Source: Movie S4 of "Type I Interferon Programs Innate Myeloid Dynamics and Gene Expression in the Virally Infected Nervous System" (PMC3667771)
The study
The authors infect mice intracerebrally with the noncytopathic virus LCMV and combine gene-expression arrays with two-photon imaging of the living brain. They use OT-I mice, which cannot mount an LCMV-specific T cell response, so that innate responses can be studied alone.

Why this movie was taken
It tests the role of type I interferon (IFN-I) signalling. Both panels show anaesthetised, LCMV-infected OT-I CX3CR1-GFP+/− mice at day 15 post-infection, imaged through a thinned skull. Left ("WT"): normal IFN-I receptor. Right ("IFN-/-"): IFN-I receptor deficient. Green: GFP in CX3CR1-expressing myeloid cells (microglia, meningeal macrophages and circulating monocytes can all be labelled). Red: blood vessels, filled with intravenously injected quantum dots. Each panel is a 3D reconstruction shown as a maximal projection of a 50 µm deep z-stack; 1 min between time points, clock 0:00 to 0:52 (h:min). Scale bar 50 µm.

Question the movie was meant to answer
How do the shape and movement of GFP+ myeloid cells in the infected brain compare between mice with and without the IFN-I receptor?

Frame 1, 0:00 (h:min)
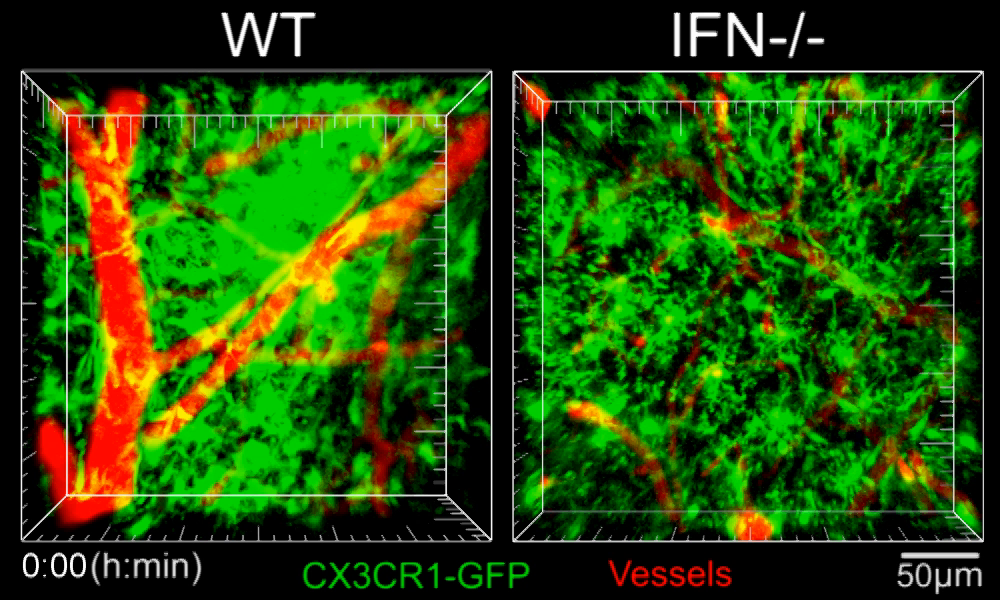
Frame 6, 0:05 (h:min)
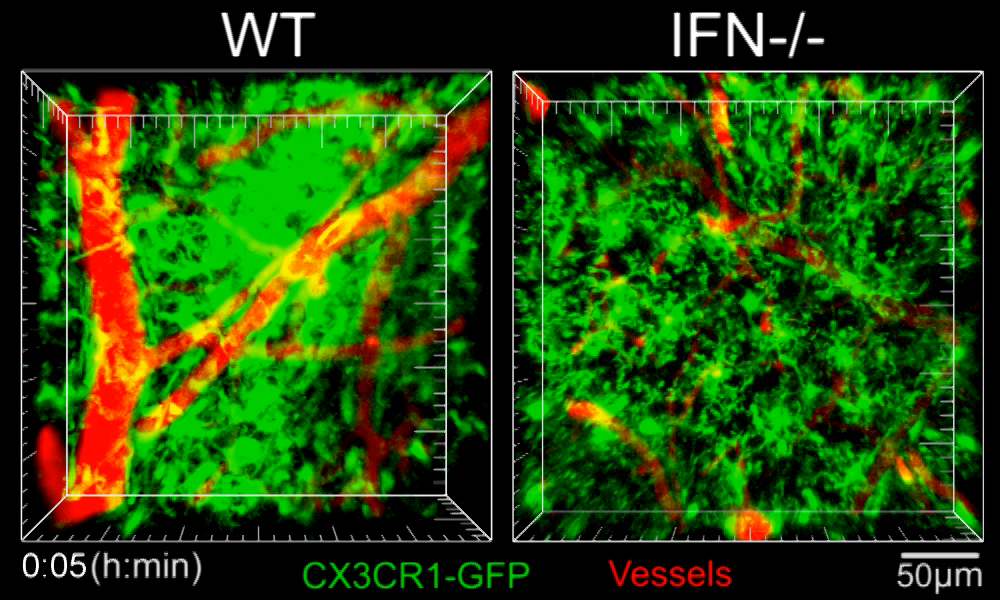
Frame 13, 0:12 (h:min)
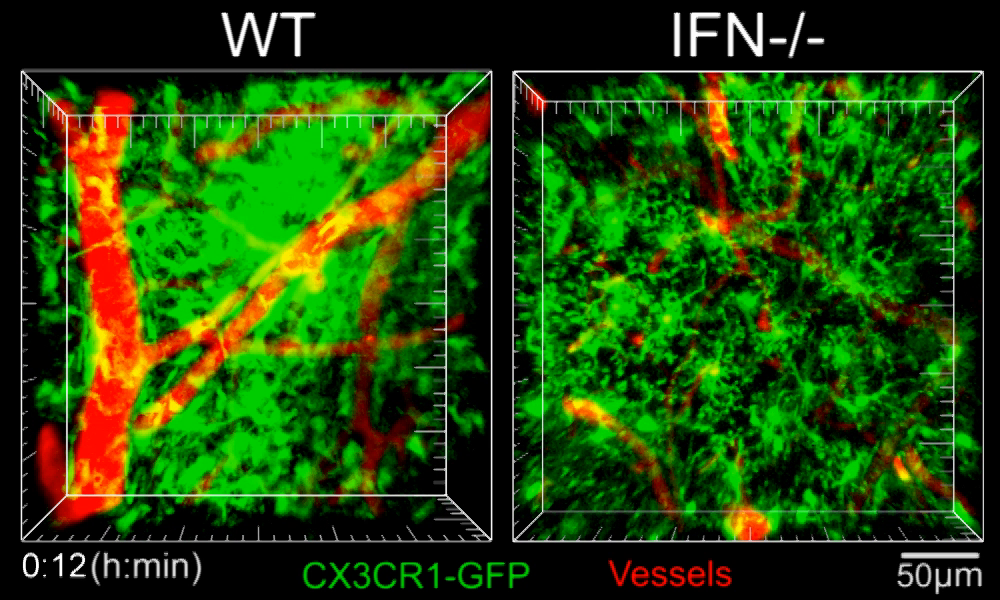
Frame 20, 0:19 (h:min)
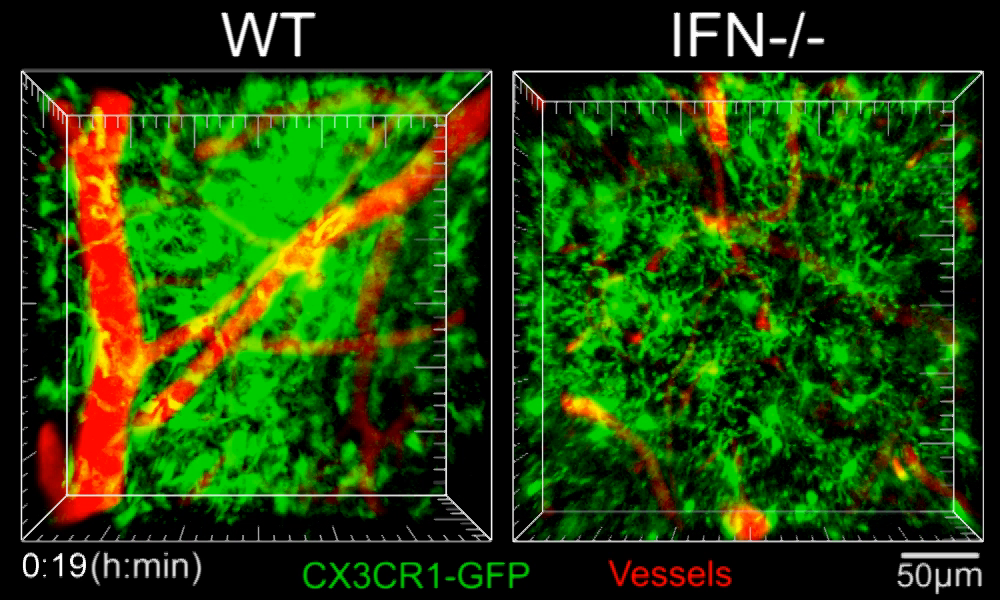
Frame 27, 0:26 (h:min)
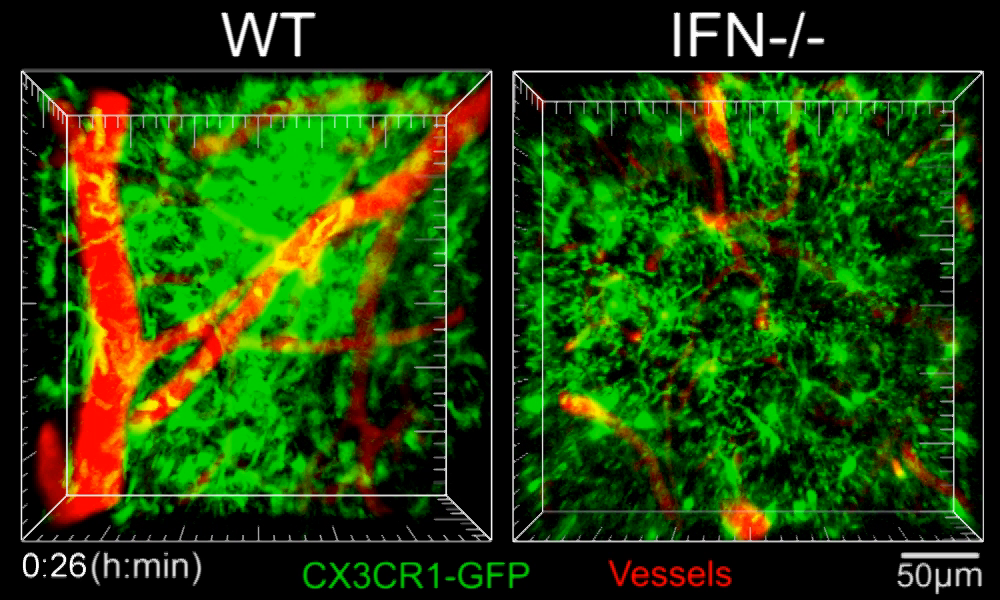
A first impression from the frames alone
The interferon-competent sheet looks flat and perforated, like the myeloid barrier described at an injured brain surface. Seen: GFP forms an almost featureless sheet without separable cell bodies, and next to it a patch pierced by clustered rounded dark holes with loop-like outlines. It is already present at 0:00. Established knowledge: after mild compression or meningeal injury under a thinned skull, surface microglia can form honeycomb networks and flattened 'jellyfish' cells. Inference: receptor-intact cells may have joined into a barrier at the glia limitans, driven by chronic infection, by the surgery, or by interferon priming that makes them overreact to the surgery. The genotype difference could therefore partly be a difference in injury response or imaged layer. Saturation may exaggerate the smoothness.

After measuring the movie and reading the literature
Flat green "sheet" is probably crowded, over-bright cells
The smooth green sheet in the one infected normal mouse shown is most likely a crowd of swollen immune cells displayed too bright for their edges to show, and nothing in the movies tests whether they have sealed into a barrier.

The decisive test cannot be run on this movie. The sheet's green signal sits at a display ceiling, median 203.6-204 to the last frame, so whether it is one flat layer or many overlapping cells is hidden. No astrocyte label, depth mark or leakage measure is present.

What is seen: in the one receptor-intact panel, green cells fill the space between two vessels, beside a holed patch, from the first frame. Only part later opens: 27% falls below the ceiling by 0:52, with four gaps. Drift may contribute. Most of the sheet was not seen to become separate cells.

The crowding itself is ordinary for this paper. I lowered the threshold in other panels to match the clipped fraction. The day-15 panel of Movie S1 then gives a patch as large as this one, 5,319 against 4,933 µm2. The receptor-deficient panel and the S1 naive, day-60 and day-145 panels give 1,245-1,979 µm2. So clipping of ramified cells does not make a patch this large, but clipping of a day-15 crowd does. Against this reading, the present patch is more solid, with inscribed radius 14.3 against 8.2 µm, and day 60 reaches 4,206 µm2 when the threshold is loosened. In two of two other day-15 panels, bodies, thick processes and round gaps become visible. Figs 7A-B and 4A, D show such crowds, and the text reports enlarged, amoeboid cells.

Is it an injury barrier? Not shown. The nearest paper I opened reports microglia extending to, then gathering at, the surface astrocyte layer after deliberate thinned-skull compression (PMC8525634). Green is nearly absent over the mid trunk of the large vessel, though not over its lower part; this argues against a blanket over that vessel, not against a layer beneath it. The holes persist no better than ordinary texture.

There is one caution about surgery. In one of two uninfected panels, clear polygonal loops appear during imaging (Movie S3); the other shows a few. Neither forms a sheet. Refocusing is not excluded and my loop counter disagreed between the two. Loops alone should not be read as infection-specific; their cause is untested.

I conclude, at about 70%, that this is a dense mass of day-15 GFP+ cells made smooth by projection and clipping. An interferon-dependent, more solid layer remains possible (7%). Unclipped single planes at known depth and unoperated fixed brains would decide.

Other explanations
1. True flattened barrier layer at the brain surface (about 12%). For: S4 is the most solid of 8 panels at matched clipping; most of it never resolves. Against: no test of depth, astrocytes or leakage; lobed outlines and a few gaps appear; Figs 4 and 7 day-15 views show cells.
2. Surgery or imaging response alone (about 5% for the sheet; perhaps 35% as contributor to loops and holes). For: in 1 of 2 naive panels (S3) scattered processes change to clear polygonal loops by frames 30-51; the other (S1) shows a few by frames 38-57. Against: neither makes a sheet; refocusing could bring loops into view; the strong-ring count rose in S3 naive but fell in S1 naive.
3. Interferon-primed over-reaction to surgery (about 6%). Not excluded: no uninfected receptor-deficient panel appears in the movies or figures seen, and all live panels are under thinned skull.
4. Imaged depth differing between panels (about 7% as main cause). WT contains larger vessels than KO, but no depth is marked.

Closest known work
PMC3667771 (source, passages opened): same mice and crowded enlarged day-15 cells; no barrier claim.
PMC8525634 (nearest other paper; passages opened): after thinning plus deliberate skull depression, CX3CR1-GFP microglia project to the surface astrocyte layer at 6 h and aggregate there by 30 h as amoeboid cells. Same: reporter, thinned skull, aggregated amoeboid cells near the surface. Differs: uninfected, deliberate injury, astrocytes and leakage tested. Left as new: only an untested possibility that infection or interferon enlarges such a response.
"Transcranial amelioration of inflammation and cell death after brain injury" (cited in PMC8525634): not opened; attempt as PMC3930079 failed. Its honeycomb and jellyfish forms are recalled from memory, a lead only.
PMC12504616: seen in search only, not opened.

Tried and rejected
Ring-counting filter: unusable as a genotype test, since KO arbors scored higher than WT at frame 1 (25.7 against 12.6 weak rings per 10^4 µm2); strong rings rose in S3 naive (0.8 to 4.2) but fell in S1 naive (4.6 to 2.2). KO in S4 showed no clear loop growth by eye, with limited resolution. Hole persistence is not special. Clipped fraction 1.0 at frame 3 coincides with an x jump of about 6 px between frames 2 and 3 and was not used. No long run of repeated frames. The automatic vessel mask gave mixed green (65 at frame 1, 48 at frame 53), so line profiles were used. I withdrew my earlier stronger wording that the sheet breaks up: most stays clipped.

